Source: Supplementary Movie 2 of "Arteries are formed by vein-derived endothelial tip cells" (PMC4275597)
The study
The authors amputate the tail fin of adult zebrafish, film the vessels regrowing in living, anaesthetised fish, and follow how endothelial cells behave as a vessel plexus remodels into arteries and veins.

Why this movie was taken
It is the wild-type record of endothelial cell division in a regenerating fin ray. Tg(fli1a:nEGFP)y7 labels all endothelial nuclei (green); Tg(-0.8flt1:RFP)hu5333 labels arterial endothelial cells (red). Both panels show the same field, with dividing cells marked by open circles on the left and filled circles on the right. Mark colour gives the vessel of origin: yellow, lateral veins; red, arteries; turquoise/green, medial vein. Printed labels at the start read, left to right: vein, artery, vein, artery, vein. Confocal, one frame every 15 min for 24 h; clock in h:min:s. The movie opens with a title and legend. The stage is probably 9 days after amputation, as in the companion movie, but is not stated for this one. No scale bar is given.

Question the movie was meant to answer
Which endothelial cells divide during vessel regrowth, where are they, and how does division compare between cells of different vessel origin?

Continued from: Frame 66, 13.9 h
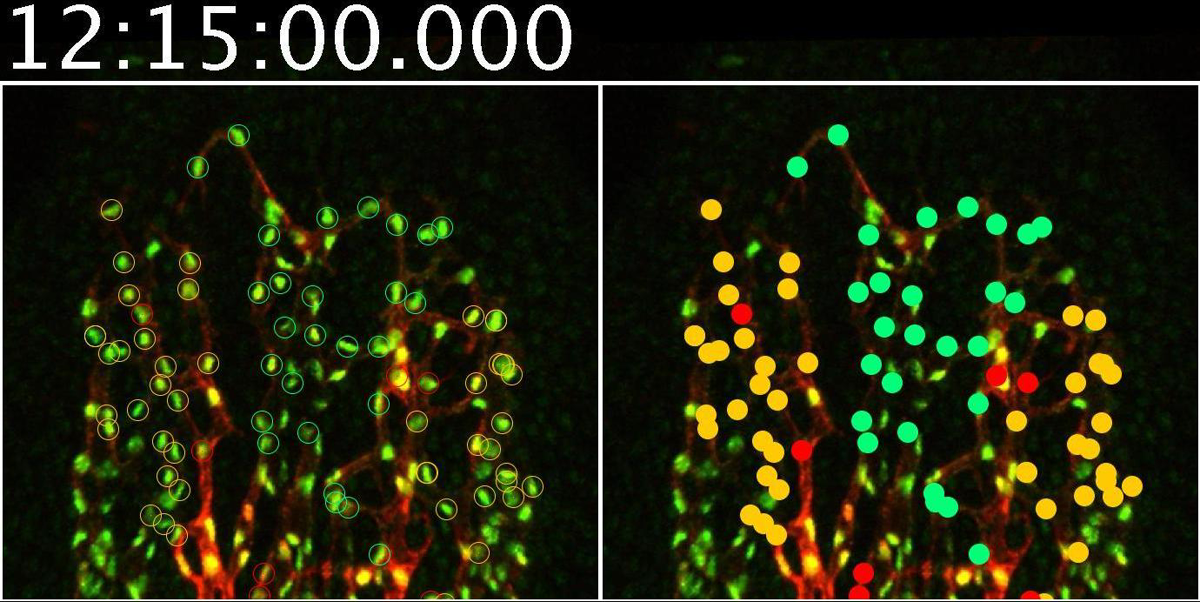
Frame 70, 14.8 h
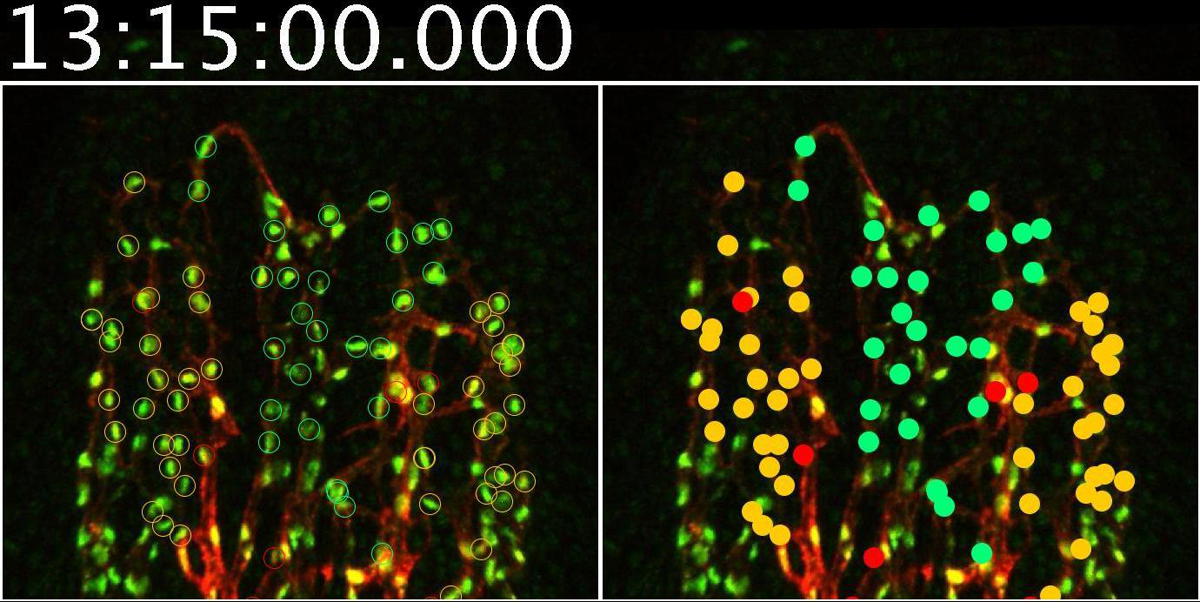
Sprout closure and cell relocation now outweigh division. On the side with the artery–vein arch, a lateral-vein cell divides at about 13:00 and its daughters part along the venous limb by 13:15. Medial-vein marks show no gain. The two artery-derived cells from the 12:00 division separate as one moves distally and the other slips to the field edge, so the loss of a visible mark is not cell loss.

The follower rounds the bend of the leading medial sprout and descends, leaving a long flt1-positive stretch with no nucleus. The front nucleus moves mostly after 12:45, and its forked process now appears to reach the opposite arterial-side sprout, probably making first contact.

In that sprout, two lateral-vein cells move down toward the artery, while another passes the artery-derived cell to the arterial side. On the short link, a pair parts and one cell nears the artery. In other vessels, endothelial cells often migrate against flow into arteries; flow is not visible here.

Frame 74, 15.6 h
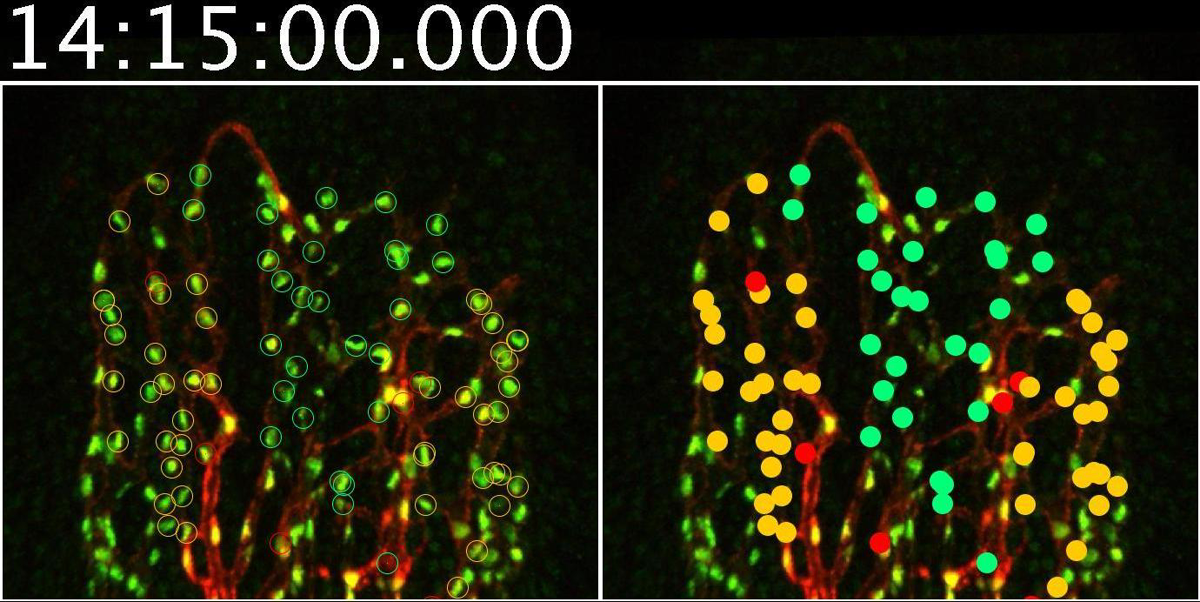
The plexus now grows by rearranging existing cells: all three mark groups stay essentially level, so no new division is clear.

On the leading medial sprout's descending limb, the follower closes on the front nucleus but slows after 14:00. The foremost lateral-vein cell of the opposite arch swings medially toward this limb, and the next one climbs behind it. A second connection between the sprouts may be forming, but no join is visible.

The artery-derived cell in that arch climbs past a neighbouring lateral-vein cell by 14:15, so arterial cells also move distally, against the earlier trend of venous cells shifting toward the artery. Meanwhile an unmarked, strongly flt1-positive cell slides down the arterial trunk, whose pointed medial spur blunts, probably as the wall remodels.

Medial-vein cells climb the connecting branch together, and in the distal loop one joins another in the far limb. On the artery–vein arch's lateral shoulder, an flt1-positive spike becomes prominent from about 14:00, probably a new sprout, while a lateral-vein cell moves toward the arch apex.

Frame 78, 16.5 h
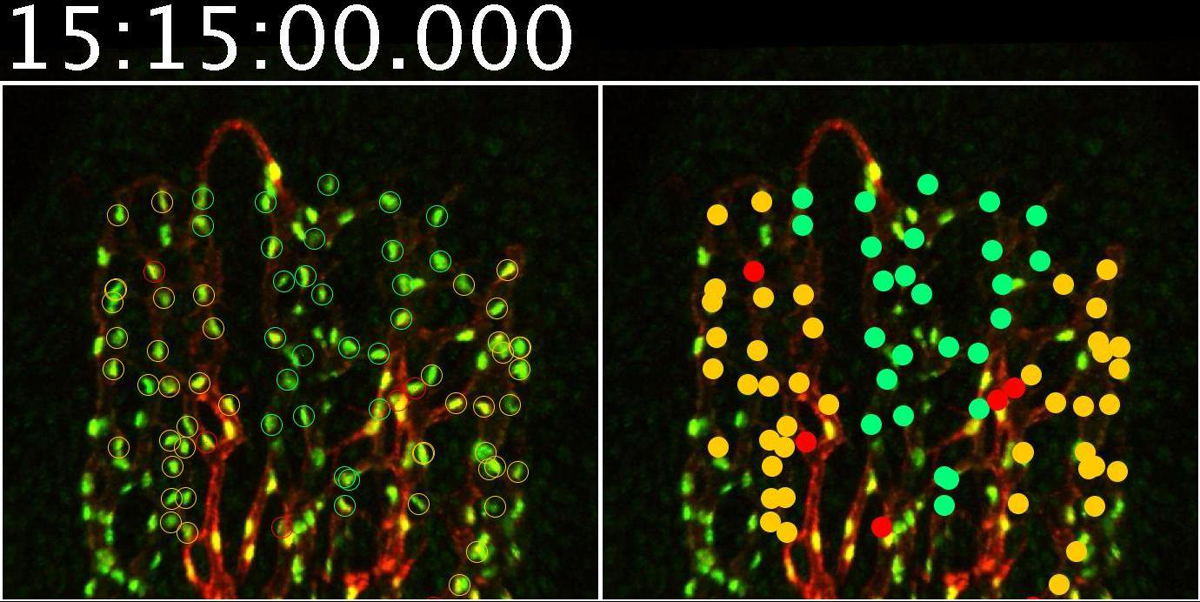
Lateral-vein cells now build a new sprout and enter the artery. On the lateral shoulder of the artery–vein arch, two lateral-vein cells that had met and overlapped separate at 14:30; they came from different places on the arch, so this is migration rather than division. One advances distally into the flt1-positive spike, supporting it as a genuine sprout, while the other moves medially along the strand leading to the distal loop. In the opposite arch, a lateral-vein cell descends steadily to the arterial trunk beside an flt1-positive nucleus.

Other relocation also needs no marked division. An unmarked flt1-positive nucleus climbs toward the apex of the leading medial sprout, beginning to fill its nucleus-free stretch, while both medial-vein cells beyond the bend continue down. The lateral-vein cell nearest them also turns down, but no join is clear. In the distal loop's far limb, two medial-vein cells separate by 14:30 and one moves towards the artery–vein arch. Another flt1-positive cell probably shifts from the arterial trunk into the inward branch. One proximal medial-vein mark disappears at 14:30, which does not by itself show cell death.

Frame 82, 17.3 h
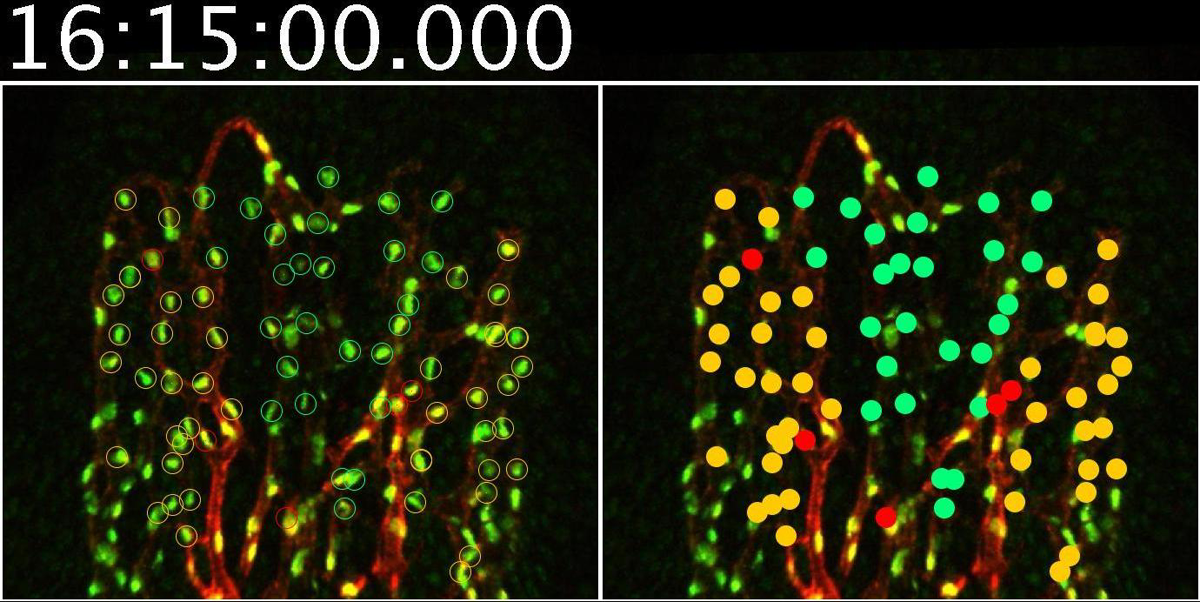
The plexus rearranges without a clear new division. A proximal medial-vein pair separates at 15:30, and lateral-vein marks that had overlapped part by 15:45 in both lateral vessels, but in each case the cells were already distinct before they bunched. The totals stay level, and the five visible artery-derived marks show no division.

Distal loops continue to close. The front medial-vein nucleus descends the leading sprout's far limb, mostly between 15:45 and 16:00, and now lies just distal to a lateral-vein cell on an flt1-positive path leading to the artery. This strengthens the case for a join, but lumen and flow remain unproven. Unmarked flt1-positive nuclei climb toward the apex behind it. Another medial-vein cell leaves this sprout's stalk for the vessel-free gap, perhaps starting a side branch.

Across the fin, a medial-vein cell descends the other loop toward the arch, while a lateral-vein cell keeps nearing the artery along the short link. In the shoulder sprout, two lateral-vein cells advance in file, confirming its outgrowth.

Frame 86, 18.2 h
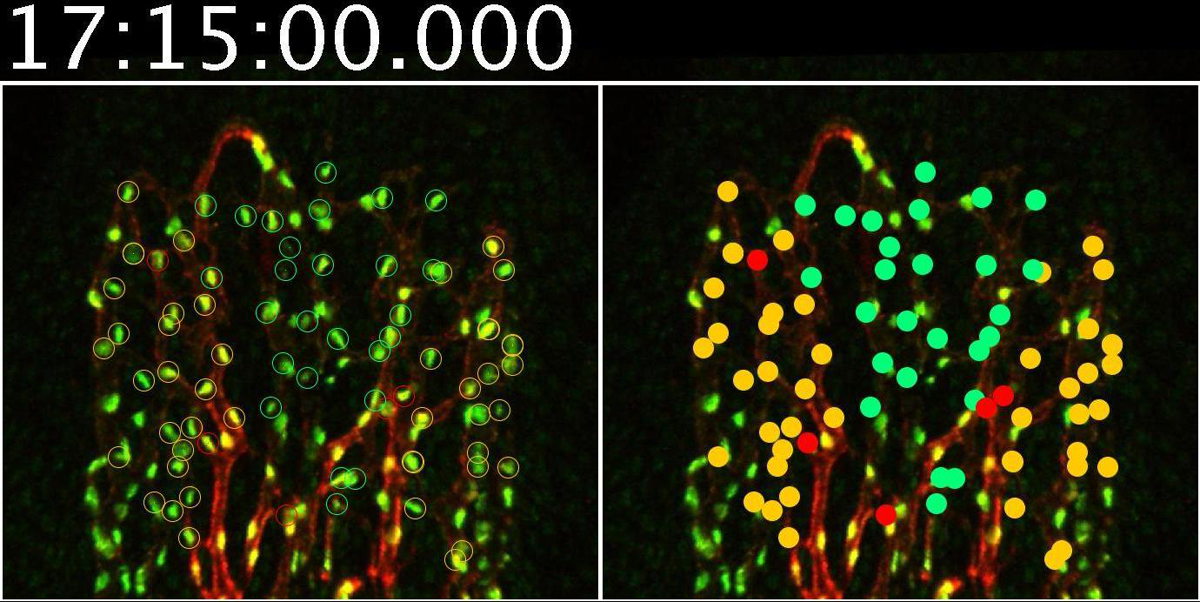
The plexus is mainly reshaping itself with cells it already has: each origin's mark total stays essentially level. Clustered lateral-vein marks beside the artery under the opposite arch part by 17:15, but the same four marks were already present when the interval began, so this is a cluster loosening rather than a division. A proximal lateral-vein pair does the reverse, drawing together after 16:30, which shows how readily marked cells bunch and part as they migrate.

Sprouts recruit cells from behind. In the leading medial sprout, a second medial-vein cell follows the first toward the gap, strengthening the side-branch idea, while the front nucleus keeps descending and unmarked flt1-positive nuclei climb to the apex. The shoulder sprout's leader hardly advances as its follower closes up.

Vessel origins mix further. Near the artery–vein arch, a lateral-vein cell comes to lie against a medial-vein cell, and another keeps nearing the artery along the short link. One unmarked flt1-positive nucleus moves down the inward branch and another enters behind it, so this branch also gains cells without a marked division.

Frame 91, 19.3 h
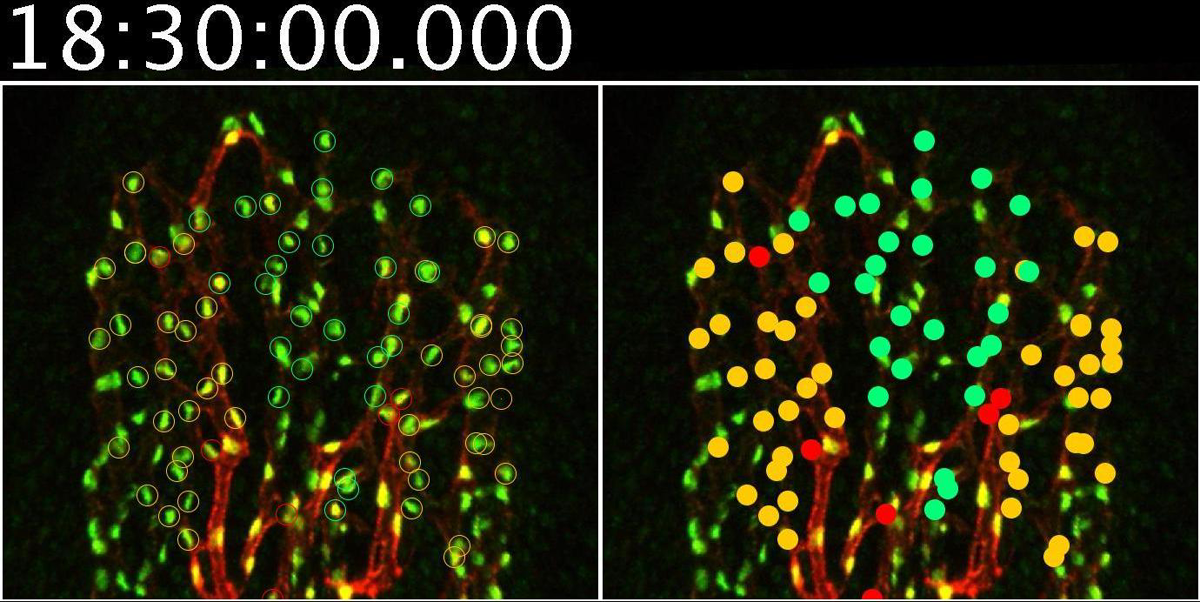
Lateral-vein cells divide again, while medial-vein cells drive outgrowth by migration. On the side with the artery–vein arch, one lateral-vein cell beside the arterial trunk divides at about 18:15, and another at the fin edge probably does so at 18:30, raising lateral-vein marks from about 42 to 44. Medial-vein marks stay near 26. Artery-derived marks rise from five to six only because one reappears at the proximal field edge, so this is no division.

Between the two distal loops, a medial-vein cell advances steadily into vessel-free tissue with a second behind it, probably forming a new sprout. More medial-vein cells climb the stalk below. The pair entering the other gap hardly progresses. Unmarked nuclei reach the leading sprout's apex by about 18:00, filling its nucleus-free bend.

In the shoulder sprout, the follower draws level with the leader by 18:30, perhaps contesting tip position. A lateral-vein cell slips past its medial-vein neighbour, and another keeps nearing the artery along the short link.

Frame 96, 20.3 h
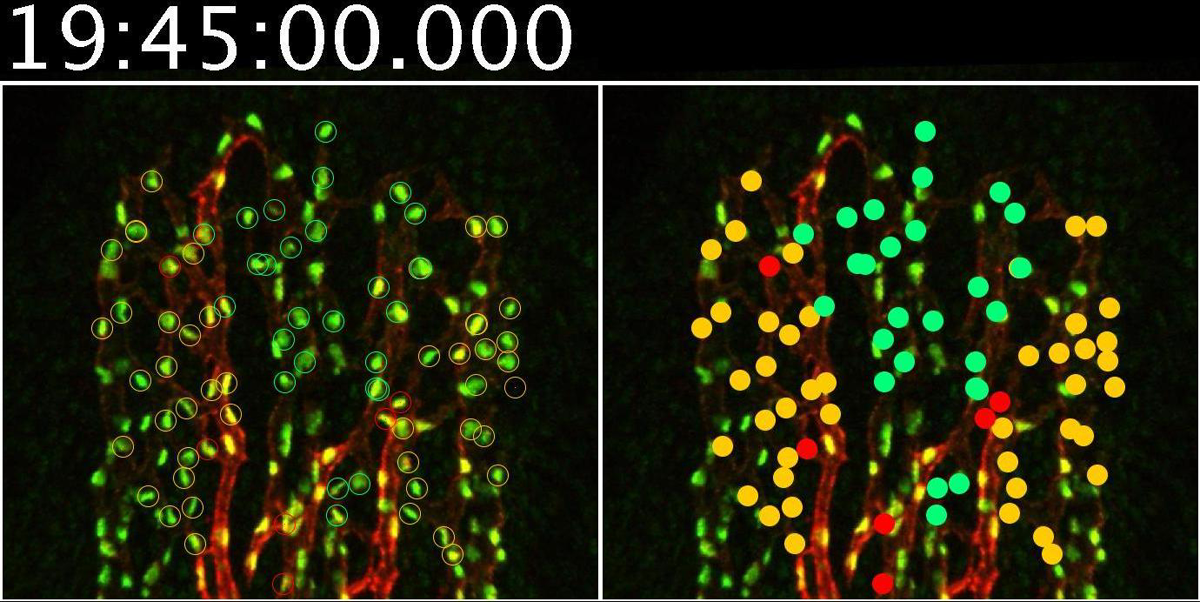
The plexus now extends by redistributing cells: each origin's marks stay level, with about 26 medial-vein (two nearly coincide), 44 lateral-vein and six artery-derived. The proximal medial-vein pair parts steadily, but its cells had bunched earlier, so no division need be involved. At the fin edge, both nuclei from the 18:30 division stay visible and move apart. Nearby, one older lateral-vein mark encloses almost no nucleus, so that cell has probably left the focal plane.

Unmarked flt1-positive nuclei pass the leading medial sprout's apex and descend its far limb, while the front medial-vein nucleus keeps moving ahead of them, so cells stream toward the artery. In the opposite arch, the foremost lateral-vein cell shifts medially as two others climb behind it, renewing that sprout.

The new medial sprout between the distal loops advances slowly, both marked nuclei moving forward. Near the connecting branch, a medial-vein cell instead moves proximally from 18:45, gathering others beside the artery-derived cells. Another medial-vein cell crosses the distal loop's apex and closes on the cell ahead. In the shoulder sprout, the two leaders advance abreast.

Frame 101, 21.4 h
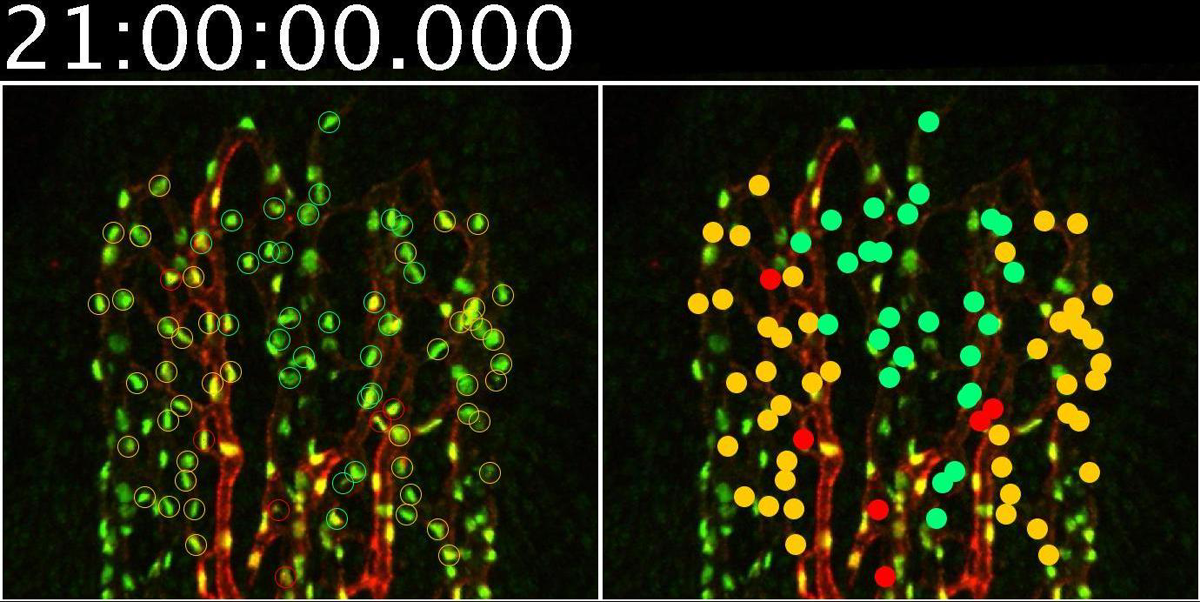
Lateral-vein cells make the one probable division, in the crowded lateral branch, where a single mark becomes two nearly coincident ones at 20:00. Medial-vein and artery-derived marks stay level.

Elsewhere the plexus reshapes by migration. In the opposite arch, cells climb the venous limb while an artery-derived cell and its lateral-vein neighbour descend toward the artery, fitting the suggested vein-to-artery drift. Two medial-vein cells turn down the distal loop's far limb, the rear one catching up by 20:45. A lateral-vein cell overtakes a medial-vein cell just below, further mixing origins. The shoulder sprout's leaders turn medially beneath an flt1-positive strand that now peaks distally and seems to reach this loop, probably joining it.

In the new medial sprout, the leader advances slowly while its follower slips back, so tip and stalk are not tightly coupled. The gap pair's leader resumes after 20:30, nearing the other loop's descending limb.

The proximal medial-vein pair converges again after 20:15, so these two cells repeatedly part and meet within the same vessel.

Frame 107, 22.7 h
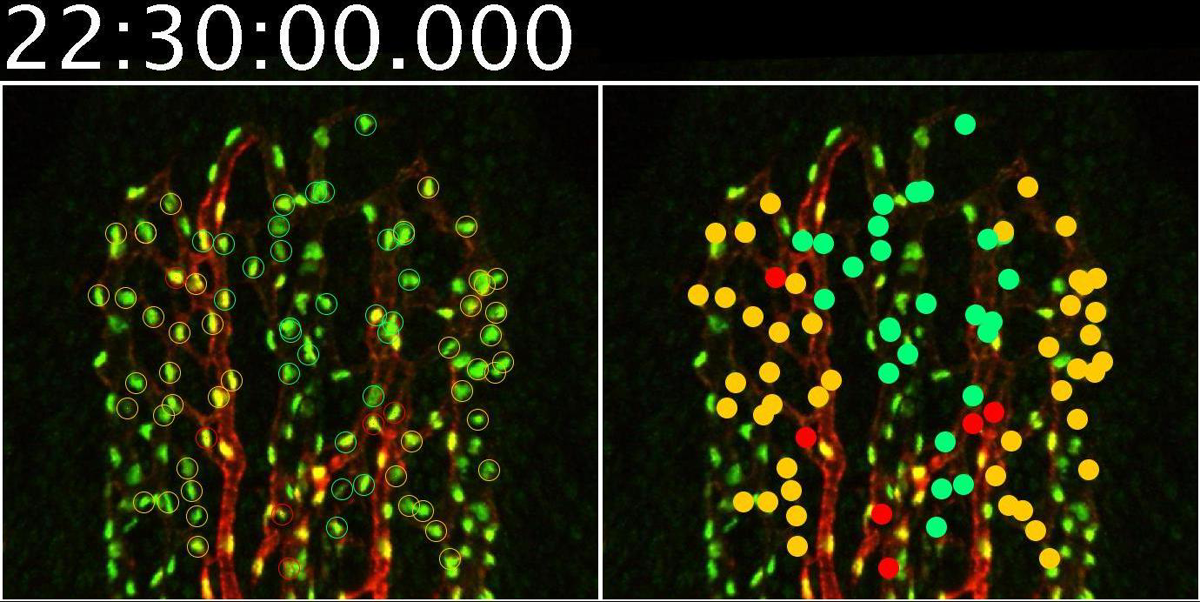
The plexus mainly extends and reconnects by moving medial-vein cells, while each origin's mark total stays about level. The new medial sprout's leader advances steadily, curving toward the other distal loop, and a second cell catches up with its follower by 22:30, restocking the stalk. Just below, two nearly coincident medial-vein marks part from 21:15 and one cell climbs; the two cells had already been distinct before they bunched, so this too is migration.

The gap pair's leader descends until about 22:00 and stops beside the second marked nucleus of the leading sprout, the front one lying further down toward the artery, so it probably bridges the gap, though lumen is unseen. Upstream, an unmarked nucleus leaves the apex for the descending limb, so that vessel keeps gaining cells from behind.

Traffic runs both ways. By the connecting branch, one of two overlapping medial-vein cells travels proximally past the artery-derived cells, while another climbs the branch. The shoulder sprout's leader resumes toward its flt1-positive peak, whereas the opposite arch's foremost lateral-vein cell retreats proximally.

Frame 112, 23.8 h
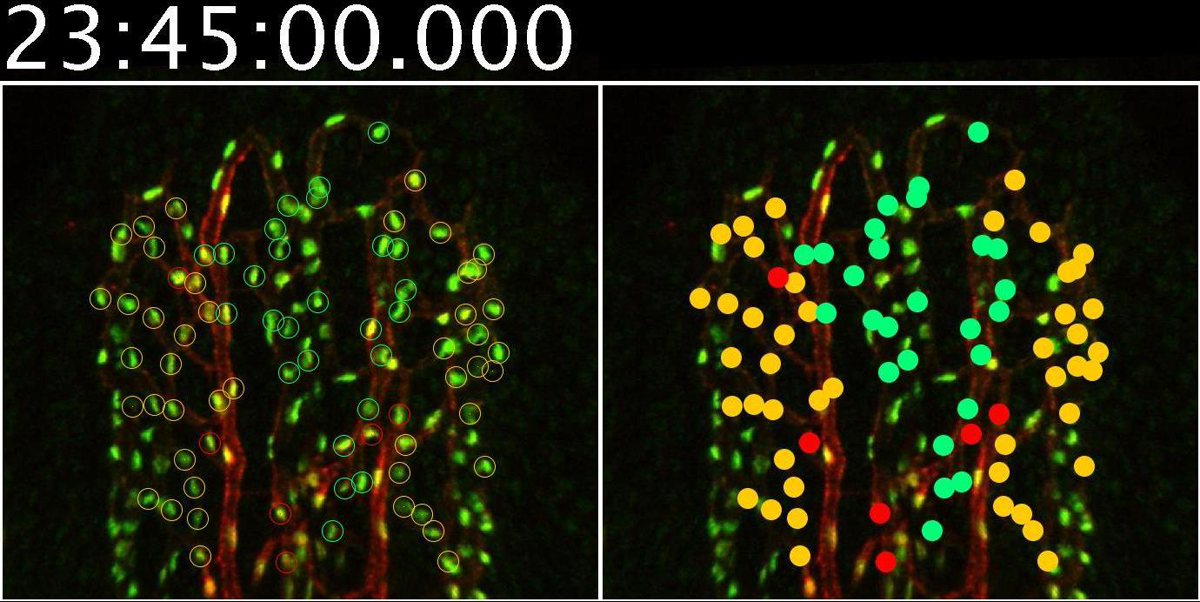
Lateral-vein cells provide the clearest new cells. In the opposite arch, one cell behind the foremost lateral-vein cell rounds up with a dimmed nuclear signal from 22:45 and divides at about 23:15; its daughters part by 23:30, taking these marks from about 44 to 45. A nearly coincident medial-vein stalk pair also separates from 22:45, but these cells had bunched earlier. Artery-derived marks stay at six and medial-vein marks near 26. The venous bias persists, although the number of cells available to divide in each vessel is not given.

Distally, the new medial sprout's leader turns down toward the shoulder sprout, whose front cell shifts medially. An unmarked nucleus rounds the apex behind the leader, so the two sprouts are probably closing another loop; a lumen is not visible.

The leading sprout's front medial-vein nucleus descends level with a lateral-vein cell on the flt1-positive path, again suggesting vein-derived cells contribute to arterial routes. At the connecting branch, three bunched medial-vein cells disperse, one climbing and one moving proximally.

